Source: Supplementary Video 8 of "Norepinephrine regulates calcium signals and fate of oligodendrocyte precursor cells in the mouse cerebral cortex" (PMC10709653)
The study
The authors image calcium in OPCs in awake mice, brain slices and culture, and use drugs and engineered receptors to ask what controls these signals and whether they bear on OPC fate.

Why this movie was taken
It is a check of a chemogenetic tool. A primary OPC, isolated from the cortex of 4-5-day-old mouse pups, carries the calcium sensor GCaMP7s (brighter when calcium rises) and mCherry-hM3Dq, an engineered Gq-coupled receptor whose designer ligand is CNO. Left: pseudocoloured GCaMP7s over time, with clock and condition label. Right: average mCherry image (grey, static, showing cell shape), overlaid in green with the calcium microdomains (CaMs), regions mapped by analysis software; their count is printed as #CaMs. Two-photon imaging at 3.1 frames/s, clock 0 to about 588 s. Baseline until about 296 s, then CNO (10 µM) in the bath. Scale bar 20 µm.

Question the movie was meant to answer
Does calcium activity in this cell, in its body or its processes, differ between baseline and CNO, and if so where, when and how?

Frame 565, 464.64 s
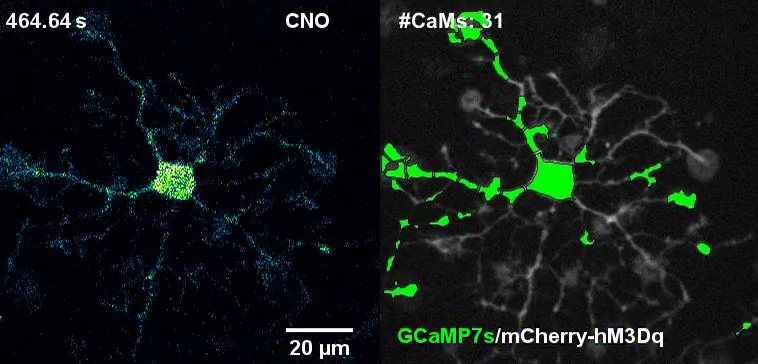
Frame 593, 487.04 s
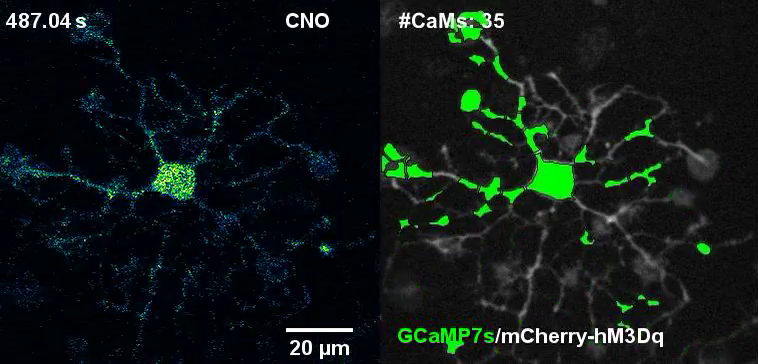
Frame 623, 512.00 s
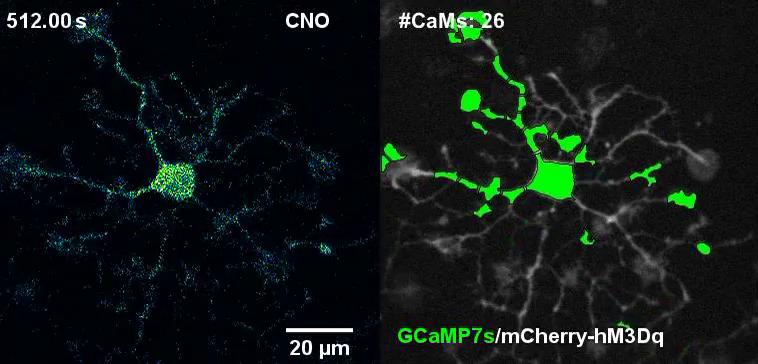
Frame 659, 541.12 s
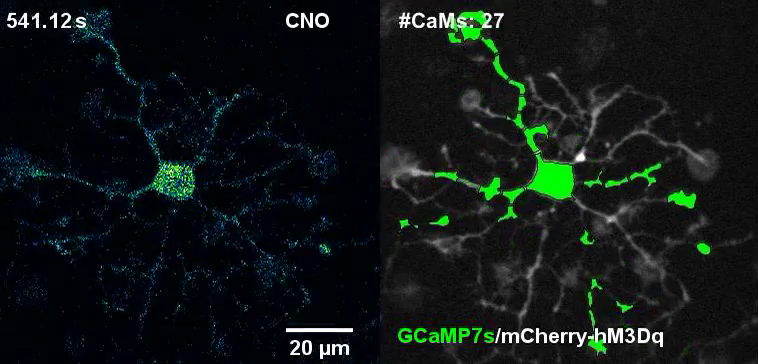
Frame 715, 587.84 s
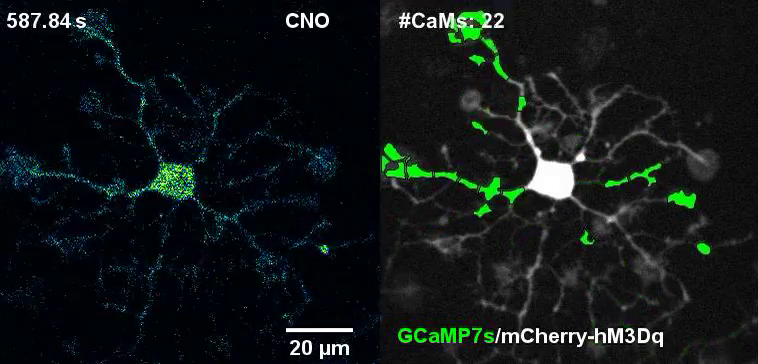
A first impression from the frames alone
The arbor holds raised calcium after the soma has returned to baseline. Seen: the soma leaves the map after about 559 s, and at 570 s and 588 s it is unmapped while the left, right and upper-left processes stay mapped. My notes put its GCaMP7s near baseline by 568 s, while the arbor stays at 1.7-1.9 times baseline. The ligand is still present. Inference: continuing calcium entry or IP3 production may be sustained in thin processes, while the soma desensitises or clears calcium better. If this holds, a strong Gq drive could leave a process-specific signal that somatic recording would miss. A slow focus shift toward the coverslip could also favour thin processes over a thick soma.

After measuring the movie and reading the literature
Branches stay calcium-active while the cell body resets
In the one cell filmed with this drug, calcium in the cell body falls back to its starting level, briefly at first and again near the end, while most of its branches stay at about twice theirs; why is not known.

The decisive test, a frame-by-frame GCaMP7s/mCherry ratio, cannot be run: mCherry is a static average. No drug test of mechanism and no second CNO cell exist in the movies. What follows is one cell.

In that cell the observation holds. In the last 28 s the soma reads 1.07 times baseline, just inside its baseline range, and the arbor 1.87; 54 of 72 arbor tiles exceed anything they did before the drug, against 3 of 76 in a control baseline window. The arbor's late rise is larger even in absolute units, and the soma is not clipped, so display scaling is excluded.

The wording needs correcting. The soma oscillates, peaking at 408, 466 and 501 s, and had already reached baseline at 445 s, with 47 of 76 tiles still raised. It is rising again in the last frames, so the ending may be another trough rather than recovery. Its disappearance from the map at 560 s is weak evidence, because the map covered it through most of the earlier trough.

The reversible trough argues against slow defocus, as do stable late profile widths and soma edges. Profiles narrowed between baseline and CNO, so a small focus contribution to the process rise remains possible.

Calibre does not explain it: thick and thin processes are alike. Distance does, in this cell: retained rise correlates with distance at 0.53 (0.32-0.70), but far exceeds near in only 4 of 7 sectors, and the lower arbor barely responds. Proximal stems follow the soma (0.90), distal processes less (0.49), while mid-arbor stays coupled (0.79). Local generation is inferred; store-operated entry, IP3 production and somatic desensitisation are untested.

Of two other movies, one agrees. In a slice OPC given phenylephrine the soma returns to 1.02 with process segments at a median of 2.57, though its pre-drug control window is not clean (10 of 25 tiles, median 1.01) and its distance trend is weak. In culture with phenylephrine neither soma responds and processes recover. No general rule follows.

The source partly shows this. Fig. 5c plots cell-body CaMs fading beside an active distal CaM, with other processes also fading. Supplementary Fig. 9j plots this cell's processes staying raised, without its soma. Branch-restricted calcium in this lineage is known. What remains new is the unplotted soma of the CNO cell and its contrast with the arbor: real, modest, and 1 of 1.

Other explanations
1. Focus shift to thin processes, about 0.08 for the dissociation. Against: soma trough reverses; between 377-430 and 561-588 s profile variance 9.23 and 9.03, soma edge gradient 0.174 and 0.178, area 1295 and 1279, drift below 0.4 px. In Video 6 edge and fine-structure measures change only 0.085 to 0.090 and 0.300 to 0.311. For: profiles narrowed from baseline to CNO (10.2 to 9.2), and the small Video 6 change is in the sharpening direction; the decisive ratio cannot be run.
2. Display floor or ceiling, about 0.03. Against: larger absolute rise in arbor, soma not clipped.
3. The late soma fall is another oscillation trough, about 0.6 as a description of the ending. For: 445 s trough, rise at the last frames, continuing oscillations in Supplementary Fig. 9c. Against: smaller events after 501 s. It does not remove the raised arbor.
4. Somatic desensitisation or better clearance, about 0.3 as a contributor; untested. For: Video 6 soma declines smoothly. Against: 1.84 peak at 501 s here.
5. Nuclear sensor diluting the soma, about 0.03: rings all read 1.05-1.11 late.
6. Process swelling, about 0.05: profiles narrow rather than widen, but static mCherry leaves it open.

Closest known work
Nearest: PMC10709653 (source, opened). Fig. 5c plots the same divergence under phenylephrine, unremarked in the passages read. Left as new: the soma of the CNO cell, its return to baseline at 445 and 570 s with arbor raised, and the distance grading in that cell.
PMC7438061 (opened): local transients in cultured oligodendrocyte branches without somatic ones, via store-operated entry and store release. Same compartment independence; spontaneous, no Gq drug.
PMC9007940 (opened): Gq agonists cause oscillations sustained by store-operated entry in human OPCs; measured per cell, no compartment comparison in passages read.
PMC11720743 (opened): astrocyte norepinephrine responses in soma and processes; other cell.
PMC8451082 (opened): Gq-DREADD astrocytes, soma and large processes only.
PMC11089000 (abstract opening only): distal astrocyte signals conditionally reaching the soma.

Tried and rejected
As causes: display clipping and floor, background change (2.3 to 2.5 units), drift and late focus change, nuclear sensor, soma halo (local background), brightness mismatch, calibre. As evidence: the CaM map, which marks the soma active through most of the 445 s trough. As general claims: distance grading across movies (weak in Video 6) and the pattern in all OPCs (absent in Video 7). The bright lower-right spot was excluded (sd 0.53 of baseline).

